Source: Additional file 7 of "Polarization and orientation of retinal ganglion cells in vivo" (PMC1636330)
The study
The authors use time-lapse 3D confocal imaging (4D microscopy) of live zebrafish embryos to follow how retinal ganglion cells (RGCs) become polarized and send out axons, in normal retinas and in mutants with a disrupted retinal neuroepithelium.

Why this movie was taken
It belongs to the analysis of nagie oko (nok) mutants, which lack a protein associated with the apical junctional complex. The embryo carries the ath5:gap-gfp transgene, which puts membrane-targeted GFP in differentiating RGCs, including their axons (white on black). Single panel: a thick confocal stack rotated by 90° to give a ventral view of the retina and optic nerve. First-frame labels mark the retina, its apical and basal sides, choroid fissure, optic nerve, optic chiasm and contralateral optic tract; dashed lines and arrowheads are drawn on, and what the arrowheads mark is not stated. Start about 48 hours after fertilization; printed clock 0 to 20 h 20 min, about 10 min per frame (worked out from clock and frame count). Scale bar 20 µm.

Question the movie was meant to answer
Where do labelled RGC axons grow in a nok mutant eye, relative to the retinal surfaces and the optic nerve?

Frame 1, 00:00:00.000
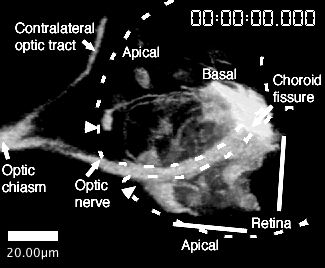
Retinal ganglion cells (RGCs) are the eye's only output neurons. Normally, they settle next to the basal (inner) surface of the retina and send axons along it to the optic nerve head, then out through the choroid fissure, across the midline at the chiasm and on to the opposite tectum. Nok, a Pals1-family scaffold at apical junctions, helps keep the neuroepithelium polarized. In nok mutants the pigment epithelium is disrupted, and some newborn RGCs touch its basal lamina at the apical side of the retina and polarize upside-down (PMC3087191). The movie asks where axons go when that order is gone, with membrane GFP from ath5 outlining RGCs and their axons.

At about 48 hours, this mutant eye has already built much of the projection. Labelled membrane is densest basally, by the choroid fissure, and a continuous optic nerve runs to the chiasm, so many axons have left by the normal exit. The thin contralateral tract leaves the chiasm back toward this eye's side. Since all zebrafish retinal axons cross (PMC9590056), it probably carries the other eye's axons and does not show that this eye's axons have crossed.

Other axons look misplaced. A slender fascicle crosses the retina to end in a blunt swelling just inside the apical edge facing the brain, marked by one arrowhead; it could be clustered growth cones or a displaced cell body. On the other side of the nerve, a thick labelled band runs from the opposite apical edge to the nerve's flank, where the second arrowhead points. It may be another group of axons joining outside the fissure, though overlapping tissue in this projection could look the same.

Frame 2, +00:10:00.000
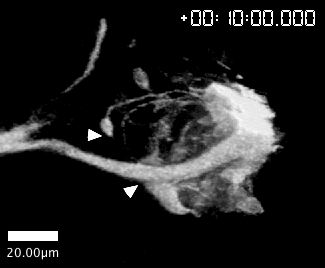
A misplaced axon bundle is probably extending along the apical side of the retina, toward the optic nerve as it leaves the eye. Its swollen tip now sits about 3 µm farther along the apical edge and tapers at the front, while the slender shaft behind has lengthened around the bend. That weakens my earlier suggestion of stalled growth cones: an advancing growth cone, or several together, fits better, although one 10-minute step cannot rule out tissue drift or a migrating cell body. A finer process just inside it follows a similar curve and turns the same way, so this route may not be a single axon's error.

The main basal-to-nerve projection is essentially unchanged. The missing stretch between chiasm and contralateral tract is more likely a loss of detected signal than axon loss, since the distal tract remains in place.

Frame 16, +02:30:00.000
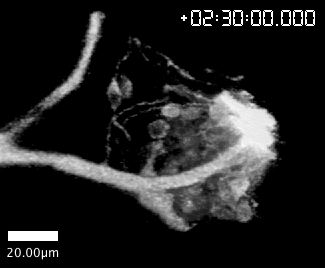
The misrouted RGC axons reached the optic nerve from the apical side. Their swollen tip advanced at roughly 10-15 µm/h and met the nerve by 1:00, with a broad foot that then thinned to a beaded shaft ending at the nerve. No cell body remained, so this was growth cones rather than a migrating cell. They probably passed into the nerve and fasciculated with its axons, but the dense label hides them there. Nerve axons may attract or hold them even off the basal route.

The finer process just inside them did not follow. Its faint leading part was lost by 0:30, leaving a small hooked tip, so it probably withdrew; the short branch that persists near the bend is likely its remnant. Others seem to be coming: by 2:00-2:10 a separate thin process ran from farther out along the apical side toward this bend. At 2:30 a spindle-shaped swelling, perhaps its growth cone, sits there beside a rounded labelled cell.

The tract is now continuous beyond the chiasm, supporting missing signal earlier. It has also thickened, which could include newly arriving axons, probably from the other eye.

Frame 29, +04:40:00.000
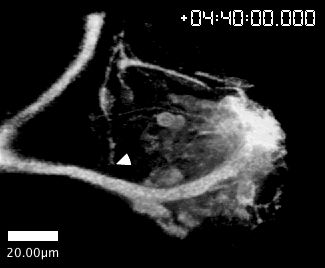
Another misrouted axon is testing the route to the optic nerve from the apical side. The drawn arrowheads pick up its tip from 3:40, and by 4:00 a thin process is visible between the bend and the nerve. It may have grown from the short branch near the bend, but by 4:30 its shaft runs up to the spindle-shaped swelling, so it could equally be that structure's leading process. The tip came close to the nerve at 4:20 but ends several micrometres short at 4:40, so it has pulled back or its end has become too faint to see; joining is not shown. The earlier beaded shaft has also faded, perhaps by bundling with this one or withdrawing.

The spindle-shaped swelling stayed in place for two hours with processes at both ends, so it is more likely a misplaced cell body than the growth cone I suggested.

Farther out, the apical process became a thick, smooth fascicle, suggesting that more axons joined it. Its leading processes branch and change direction at the corner, including a transient outward extension at 4:20, as growth cones do when searching.

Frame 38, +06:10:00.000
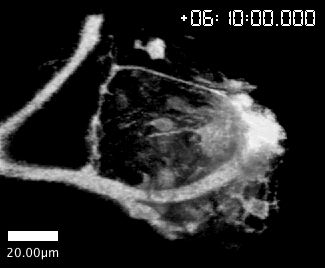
The misrouted axons have now completed a second connection to the optic nerve from the apical side. A faint leading process came within a few micrometres of the nerve by 5:00 and a thicker shaft filled in behind it. The front fell back or faded at 5:30, then a fine filament bridged the gap at about 5:40. By 5:50-6:00 the whole shaft met the nerve, and by 6:10 it had a broad foot there, like the first bundle. The approach was therefore advance, retreat and advance again. Probably later axons followed a pioneer and bundled with it, although one growing axon could also thicken. Whether they then turn along the nerve is hidden.

The outer fascicle bends at the corner and runs continuously into this shaft from 5:40, so its axons probably supply much of it. Small side branches still probe outward there. Outside the fascicle, a rounded labelled cell brightens from about 5:20 and puts out a short process, perhaps a misplaced neuron raising its reporter.

The spindle-shaped swelling has moved roughly 10 µm or more toward the nerve, opening at times into a dark-centred loop. That weakens my stationary cell-body reading: a migrating cell, a following growth cone or separating axons are all possible.

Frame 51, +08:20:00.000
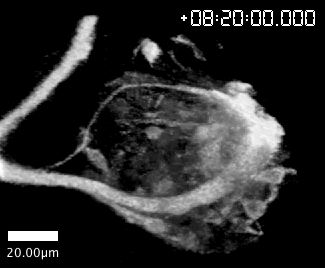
The misrouted fascicle is shortening its path into the nerve, probably under tension. Its broad foot was gone by 6:30, leaving a thin link that angled toward the chiasm, and the junction then slid roughly 15 µm that way while the sharp outer corner rounded and moved inward. Axons anchored farther along the nerve and pulled taut would peel away from its near part like this; in cultured mouse olfactory axons, pulling does unzip adhering shafts (PMC5478281). That supports the hidden turn toward the chiasm, although the tips are not visible and local tissue movement could contribute.

The swelling on the shaft had largely thinned by 7:40, and most outward branches at the corner disappeared, so exploration has probably given way to a consolidated bundle. Late-arriving growth cones may have moved into the nerve.

A teardrop-shaped labelled body emerged from beside the swelling and remains attached where the fascicle kinks, perhaps tethering it. It resembles a displaced cell body more than a growth cone. Near the retina the fascicle thickened, probably as more axons joined.

On the nerve's other side, a dark slit now separates the nerve from the labelled band along the opposite apical edge. The band reads as a strand converging on the nerve, which fits axons joining there as well.

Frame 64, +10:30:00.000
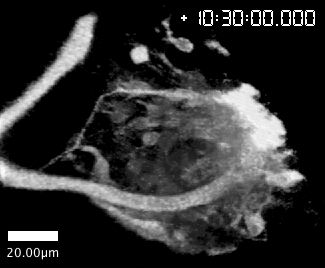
The misrouted fascicle is taking on more axons while staying anchored to the nerve. At 8:40 its retinal part is thicker up to a blunt branch that turns back into the retina. The branch becomes hooked, lingers until 9:50 and is gone by 10:10, when the thicker stretch reaches the corner. A growth cone probably left the bundle, explored a dead end, then withdrew or rejoined it.

Beyond the corner the shaft is still thin, so few of these later axons seem to have reached the nerve. It has straightened between a sharper corner and the kink, while the nerve junction slid only about 3-4 µm farther toward the chiasm. This fits continuing tension between attachment points, though tissue movement remains possible; the corner's earlier inward shift has not continued.

The teardrop body stretched into a curved arm over the kink, with a short process beyond by 10:10. This weakens my displaced-cell-body reading: a migrating cell or broad axonal process is also plausible. The main optic nerve shows no clear change.

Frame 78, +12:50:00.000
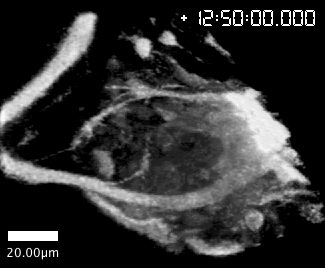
Later misrouted axons are now advancing along the pioneer path. Between 10:50 and 11:20 the thin shaft beyond the corner thickened and bowed into an arc, and by 12:00 the thick part reached the kink. Its front splayed into loops and ragged lobes, probably several growth cones slowing at a choice point. Only a faint thread still runs from there to the nerve, so mass entry by this group is not shown. The arc also suggests the shaft is no longer pulled straight.

The teardrop body withdrew its arm, separated from the fascicle over 12:00-12:20 and rounded up, so my suggestion that it tethers the kink now looks wrong; it is more likely a cell than an axonal branch.

Another axon probably took a third route into the nerve, from inside the eye. A faint line runs down toward the nerve at 11:30, and the arrowhead tip goes from just inside the eye at 12:00 to the nerve's inner edge at 12:10, then a few micrometres along it toward the chiasm by 12:20-12:30. A bright process enters the nerve there at 12:20, and by 12:40-12:50 a curved shaft can be followed back into the eye. Near the old corner, a fine branch instead leaves the fascicle and continues straight outward, so following is not obligatory.

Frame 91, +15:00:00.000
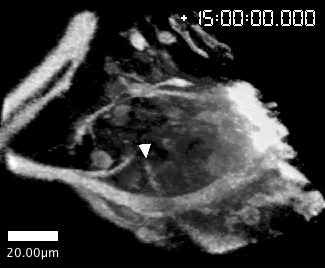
The misrouted fascicle has stalled at the kink instead of delivering its later axons to the nerve. Its splayed front has stayed in almost the same place for two hours, putting out and withdrawing lobes, including a side arm toward the neighbouring labelled cell at 13:30. The thread to the nerve is now only faint fragments, so the pioneer link may be breaking down or have become too dim to detect.

Another axon seems to cross the nerve into this part of the eye. From 13:00 a thin, bright process on the opposite side of the nerve ran up to it. At 13:40 the arrowhead appears on the facing edge, then follows the near edge until 14:00 and steps inward at about 15 µm/h to 15:00, a growth-cone pace. A faint shaft trails back to the nerve and at times across it. The axon therefore probably comes from the far side and passes over or under the nerve without joining it, although a branch from the nerve is not excluded.

The earlier curved process from inside the eye thinned to a faint line at 13:50-14:00, then thickened again from about 14:20, with a swelling on it. It seems to have persisted, perhaps with a later axon following it.

A second bundle appeared as fragments beside the tract and was continuous by about 13:40, probably new axons following it. As this tract returns toward the imaged eye's side, they are probably the other eye's axons.

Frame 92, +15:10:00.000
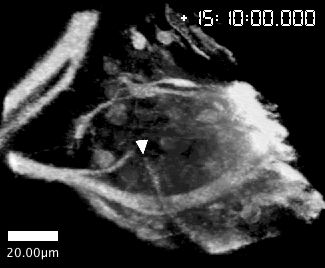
The axon that seems to have crossed the nerve is probably still extending into the eye. The arrowhead steps only about 2 µm farther inward, near the earlier pace, and the axon's own tip is too faint to confirm that advance by itself. Its shaft is clearer, running back to the nerve and apparently across it toward labelled tissue on the far side. That supports an origin beyond the nerve, with the axon passing over or under it in this projection, so contact with the nerve does not oblige an axon to join. Its tip now lies only about 4-5 µm from the end of the curved process that enters the nerve nearer the chiasm, so the two may meet.

The misrouted fascicle remains stalled at the kink, with its lobes only remodelling slightly. A faint thread can again be followed most of the way toward the nerve near the chiasm, favouring a dim, persisting pioneer link over breakdown, though its junction is unclear.

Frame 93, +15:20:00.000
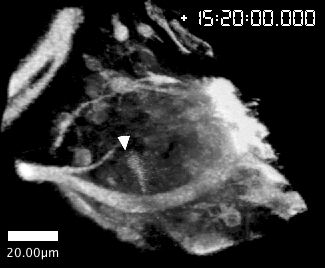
The stalled misrouted fascicle may be advancing on the optic nerve again, but the evidence is weak. Its blunt, lobed front at the kink has become a tapered tip ending about 6 µm from the nerve. The thick part reaches roughly 5 µm closer relative to the neighbouring round cell, but thin lobes already extended that far at 15:10. One or a few axons may therefore be filling in behind an existing leading process, rather than growing 5 µm in ten minutes. The embryo also shifted by about 7 µm relative to the imaged volume, so a changed view could account for part of it. Contact is not shown.

The axon that crossed into the eye has held its place, with at most a slight advance, because its arrowhead moved with the surrounding tissue. It looks thicker, but its comb-like striping suggests movement during the stack rather than added axons. Its continuation across the nerve is not clear in this frame, which alone does not count against the crossing seen ten minutes earlier. The shortened nerve and tract ends probably reflect the shifted imaging volume, not retraction.

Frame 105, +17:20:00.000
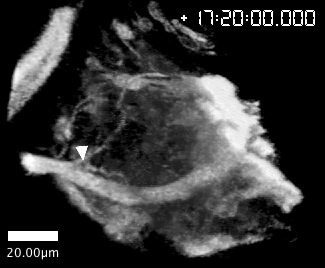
Misrouted axons now appear to have two further ways onto the optic nerve, both using the curved process as a track. The axon that crossed the nerve met this process at about 15:40, with its own shaft visible across the nerve again at several times until 16:40. The arrowhead then moved some 15 µm along the curved process to the nerve, nearer the chiasm, by 17:00. The inward shaft meanwhile faded and a low loop appeared beside the nerve. Most simply, its growth cone fasciculated with the other axon and followed it into the nerve, and its slack shaft then settled against the nerve. This corrects my reading that it was still growing away, although withdrawal is possible.

A second axon or small group left the thick apical fascicle at its corner. A thin process was clear by 15:50-16:00 and headed across the eye's inside, and its proximal part was thick by 16:20. By 17:10 the thick part ended in a knob, with a thin line continuing to the nerve; at 17:20 that line is beaded along its length. Probably axons left the stalled bundle and followed the curved process down.

The older fascicle thinned proximally, its splayed front became a rounded swelling, perhaps partly an overlapping cell, and a fine tail now reaches or nearly reaches the nerve.

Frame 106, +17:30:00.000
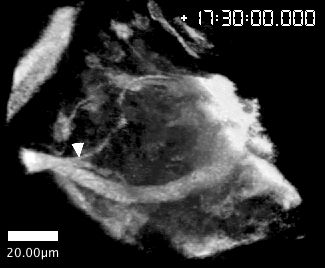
The direct route into the optic nerve is holding, and its nerve-side half is firmer: the process now reads as a smooth, continuous shaft that curves down and merges along the nerve's inner edge, angled toward the chiasm. A small bright swelling sits at its mid-bend, where the line was blurred and striped ten minutes ago. It lies where the fascicle's branch ended in a knob at 17:10, so it could be that branch's growth cone on this track, or a varicosity.

Between the swelling and the short stub at the fascicle's corner, the process is now very faint. My view that axons from the fascicle run all the way down is therefore less secure; the lower shaft could instead be the older curved process, with the swelling at its inner end.

The arrowhead moves about 2 µm toward the chiasm, to where this shaft joins the nerve, and the low loop lies closer against the nerve. Both fit the crossing axon having joined it, but the shift is small. The older fascicle keeps its swelling, and its tail is fainter near the nerve.

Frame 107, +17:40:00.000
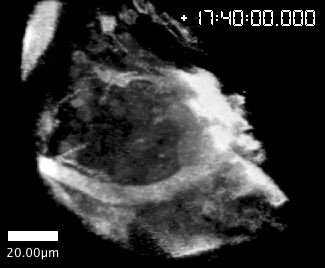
The direct route into the optic nerve no longer looks continuous, which weakens my view that it was holding. The nerve-side shaft is now a short, straight process pointing into the eye. It has lost its upper curve and the mid-bend swelling, while the fascicle's corner keeps a stub ending in a small knob. The gap between them has grown from about 6 to nearly 20 µm. The shaft has shortened from about 22 to 13 µm, and a process that collapses or is pulled loose can do that in ten minutes. The embryo also shifted by about 6 µm and the nerve's chiasm end is cut short, but the lost stretch lies well away from that cut edge. Leaving the imaged volume there is therefore unlikely to explain it, although dimming or loss at the dorsal or ventral limit remains possible. Whether the swelling belonged to the fascicle's branch or to the nerve-side axon is still open.

The low loop persists along the nerve's inner edge and meets the short process where it joins the nerve, so together they form a V. The older fascicle persists as a straighter, thin shaft with its swelling, and its short tail appears to reach the nerve. The main basal projection shows no clear change.

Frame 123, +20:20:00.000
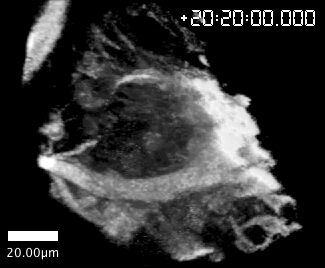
The misrouted axons end this movie without a visible lasting bridge from the apical fascicle to the optic nerve. After 17:40 the nerve-side process survived, with a swollen tip at 18:20-18:30, and thickened. It reached only from about 13 to about 17 µm by 19:00, with no clear extension after that. This argues against collapse, but the gain is small beside the 10-15 µm/h of advancing axons here, so steady growth into the eye is not shown. It may simply be the remaining nerve end of an axon that entered from inside. The lower arm of the V at 18:30 is the low loop already present, not a new branch, and it became hard to separate from the nerve by the end, as if lying down along it.

The fascicle's corner put out thin processes at times between 18:10 and 19:50, but none met the nerve-side process; by 20:20 about 20 µm separated them. The older shaft beyond the corner faded to fragments, probably by withdrawal or breakdown, although dimming remains possible. Its swelling stays near the nerve on a short stalk.

At the retina's edge on the nerve's other side, labelled membrane came to surround dark spaces, one about 10 µm wide. These could be swelling cells or gaps between them.

The thick basal projection persists, so in this nok mutant eye most labelled axon membrane still leaves by the normal exit while some axons take apical routes.

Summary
RGC axons normally follow the basal retinal surface to the optic nerve and cross at the chiasm. In this nok mutant eye, the basal projection already reached the nerve at 0:00 and persisted to 20:20. A smaller misplaced bundle crossed the retina and turned along its apical side. Its swollen tip, probably growth cones, advanced at about 10-15 µm/h and met the nerve by 1:00. A second shaft advanced, fell back and then joined by 5:50-6:10, probably as later axons followed a pioneer. Its junction then slid about 15 µm toward the chiasm by 8:20, perhaps under tension.

Later axons thickened the bundle, but their splayed front stalled at a kink from about 12:00 to 15:10, with a thin thread leading on. Meanwhile an axon from inside the eye entered the nerve at about 12:20. Another apparently crossed the nerve from its far side, grew inward at about 15 µm/h, met the first at about 15:40 and seems to have followed it to the nerve by 17:00. A branch of the stalled fascicle appeared to take the same track at 17:10-17:20, but the line was broken at 17:40. By 20:20 the older shaft was fragmentary, and about 20 µm separated the fascicle's corner from the short process left at the nerve. Withdrawal and lost signal remain hard to separate.

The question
The movie answers this partly. Most labelled axon membrane lies basally and continues into the optic nerve, clearest at 0:00 and 6:10. Some axons instead run along the apical side and approach the nerve outside the basal route; 1:00 and 5:50-6:10 show bundles meeting it. A labelled band along the opposite apical edge also converges on the nerve, clearest as a strand from 6:30, and may be a second such group. Later axons stalled (12:50-15:10), and no complete apical bridge is visible at 20:20. So basal exit largely works here, while apical routes can reach the nerve but are unreliable. In another nok-deficient eye from the same study, an apical axon grew along the apical surface away from the nerve.

A likely reason comes from other work: in nok mutants the pigment epithelium is disrupted, and RGCs that touch its basal lamina polarize upside-down (PMC3087191). This movie does not label that lamina or the cell bodies of origin. Nor does it show whether misrouted axons travelled on inside the nerve or crossed: dense label hides them, and the visible tract probably carries the other eye's axons. Contacts are seen in projection. With one mutant eye and no wild-type comparison, it cannot by itself attribute the errors to nok loss.

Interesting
1. *Pioneer success, follower stalling.* Early bundles met the nerve, but a thicker later group splayed at the kink. The nerve may attract axons only during an early window, or the pioneer track may deteriorate. Single axons still seemed to reach the nerve after the stall began, which weakens the early-window idea. Stalling is fairly secure; its cause is unknown. Test by ablating pioneers or transplanting labelled RGCs of different ages.

2. *A sliding junction.* The fascicle's attachment moved toward the chiasm between 6:10 and 8:20. Axons anchored farther along may be pulled taut and peel away from the nearer nerve, as tension does to adhering axon shafts in culture (PMC5478281). Movement is clear; tension is a moderate guess. Laser cutting should produce recoil if it is right, and labelled surrounding cells would reveal tissue drift.

3. *Passing the nerve, then following an axon.* Between 13:40 and 17:00 one axon seems to have crossed the nerve without joining it, then turned on meeting a single axon that entered it. A growth cone may need a suitable partner or angle, or may have passed at another depth. The turn is fairly secure; the crossing and the entry are moderate. Viewing the stack from the side and photoconverting single RGCs would settle depth and origin.

